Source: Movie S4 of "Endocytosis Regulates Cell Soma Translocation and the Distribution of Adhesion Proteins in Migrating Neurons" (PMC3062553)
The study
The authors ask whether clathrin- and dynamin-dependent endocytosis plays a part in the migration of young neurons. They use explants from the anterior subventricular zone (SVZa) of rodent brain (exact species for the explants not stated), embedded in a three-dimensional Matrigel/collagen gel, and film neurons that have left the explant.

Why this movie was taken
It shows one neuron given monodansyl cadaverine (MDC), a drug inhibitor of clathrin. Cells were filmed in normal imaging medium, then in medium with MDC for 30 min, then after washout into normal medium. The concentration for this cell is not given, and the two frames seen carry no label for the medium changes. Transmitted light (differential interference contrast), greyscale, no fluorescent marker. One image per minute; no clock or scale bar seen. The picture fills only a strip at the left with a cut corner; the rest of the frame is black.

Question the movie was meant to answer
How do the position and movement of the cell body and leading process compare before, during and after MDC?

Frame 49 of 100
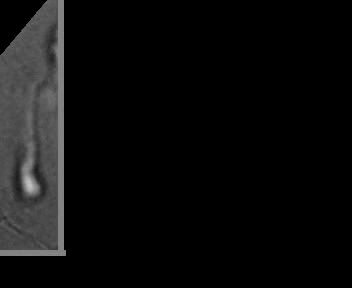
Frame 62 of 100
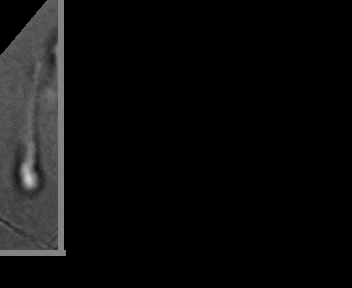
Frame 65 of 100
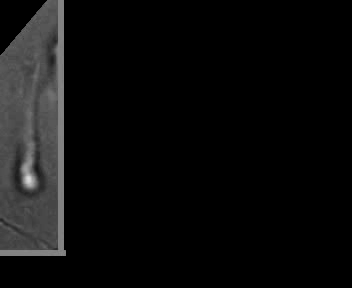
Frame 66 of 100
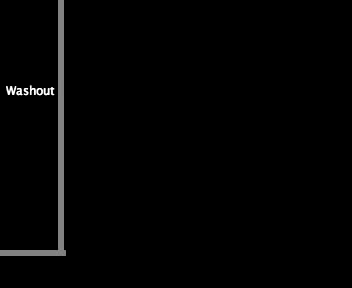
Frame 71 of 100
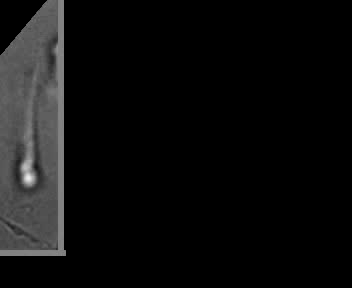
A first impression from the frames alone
Cell contents pass through lobes at nearly fixed sites that were marked by shoulders before the soma moved. Seen: a shoulder on the proximal process is recognisable from about frames 43-62, and a second one farther along is clear by frames 83-85. At frame 87 the rear swelling and front bulb form at about these same two places. The rear swelling keeps its position to about frame 97 while its bulk falls and the front lobe grows. Earlier, the dilation that filled by frame 10 was where the soma came to rest by frame 36. Inference: the soma moves between stations set in advance. These could be gel pores, actomyosin rings, organelle-filled varicosities or adhesion sites. A freely sliding nucleus-led soma would carry its swelling forward; here the swellings stay and the contents move.

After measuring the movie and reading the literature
Neuron's body enters swellings formed just ahead
In this film a young neuron pushes its bulk through swellings that stay nearly in place and appear a few minutes beforehand, the step already described for these cells, and only some moves of the other filmed neurons could be matched to an earlier swelling.

What failed comes first. The claim that lobe sites are marked long in advance could not be established, and swellings do not reliably forecast where a soma stops. Of 11 soma moves in five moving cells, 3 clearly ended at a swelling measured beforehand, 3 partly, and 5 could not be matched. A non-moving K44A-dynamin cell kept a fixed swelling and waist through frames 9-65 without moving.

Migrating SVZa neurons advance in jumps: a swelling, the dilation, forms in the process and the soma moves into it. In the late S4 move, near-fixed lobes are real. In frames 86-98 three swellings sit near rows 116, 131 and 147 with a waist near 138, after averaging over the compression block. The rear swelling brightens to frame 88, loses about 70% by frame 92 and holds its place until frame 98 while the front gains. Nearby gel specks hardly move. The front swelling drifts about 6 rows and bulges sideways, so it is less fixed.

The same sites are present in frames 82-85, some in 80-81, before the jump at 86-87. Earlier than that, the shoulder begins at row 144, a block edge; smooth synthetic processes acquire false shoulders there under harsh compression. One supporting detail is wrong: the early dilation was not the soma's resting place. The soma stopped behind it.

The clear matches elsewhere are the first S5 move, before drug (dilation 227, soma 221), and the last S2 move (bump 149-153, soma 151). In the drug-free S1 cell the dilation ends inside the soma, but its brightness peak lands well beyond. No chance test was made for these matches.

The source paper already makes the central point for this cell. Figure 4B draws a line at the dilation, 'which becomes that of the cell rear after washout', and Figure 8 shows an hourglass nucleus entering the former dilation. The text proposes the dilation as an anchor for the nucleus. Reviews describe the same cycle.

What remains is a string of three lobes in one move of one drug-washed cell, visible in the figure and not discussed in the passages I read. Its cause is untested: no nuclear, adhesion, myosin or gel marker is present. I judge ordinary dilation-led nucleokinesis about 80% likely. Original images of many cells, with nuclear and gel-fibre channels, would decide whether several sites are set in advance.

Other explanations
1) Gel pores or fibres set the waist (about 35% as a contributing cause, compatible with the main account). For: waist fixed to about 2 px, front lobe off-axis. Against: no fibre visible at row 138. Cannot be run here: gel structure was not imaged.
2) Stations set well in advance by contractile rings or adhesions (about 7%). For: 4-6 min lead in S4; fixed dilation for about 25 frames in S1. Against: longer lead in S4 not resolvable, early dilation not the stopping point, 5 of 11 moves unmatched, no marker.
3) Codec-grid or focus artefact (about 5% for frames 82-98, about 35% for the exact shoulder position in frames 36-65). For: edges at rows 112, 144, 152 coincide with 8-px blocks. Against: lobes and waist survive block averaging. Focus was not separately measured.
4) Blebbing or drug damage (about 10%). For: S5 shows rounded lobes around the soma just before and during MDC. Against: S4 lobes are ordered along the process and the soma rounds up in front by frames 99-100.

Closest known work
Nearest: PMC3062553 (source; opened by keyword, with figures): same cell, dilation position becomes the next cell rear. Left as new: several lobes in a row, not discussed in the passages read.
PMC5532600 (opened by keyword): review; the nucleus elongates, enters and replaces the dilation, and the cycle repeats; cortical neurons, single dilation.
PMC7080992 (opened by keyword): review of Schaar and McConnell 2005, SVZa neurons in Matrigel, saltatory nuclear movement toward a dilation with rear myosin IIB and blebbing; same system.
PMC11790904 (opened by keyword): olfactory interneurons in 3D Matrigel, process extension drives myosin-dependent somal translocation; no lobe mapping in the passages read.
PMC6627020, PMC11338266 (search openings only, not opened): non-neuronal nuclei passing pores.
PMC1242322 was requested and is not in the open collection.

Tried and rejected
Curvature-based shoulder detection gave fixed rows on the codec grid; replaced by block averages and a synthetic control. Synthetic blockiness was infinite at low quality (flat blocks make the denominator zero) and 4.0-16.5 at milder settings, against 2.04 in the movie, so settings were never matched. The early dilation as resting place was rejected. The first S1 kymograph averaged too wide a strip; redone with a maximum projection. The claim that the other movies repeat the sequence cleanly was narrowed after counting all moves: 3 clear, 3 partial, 5 unmatched of 11. S3 and early S2 width masks are noisy.

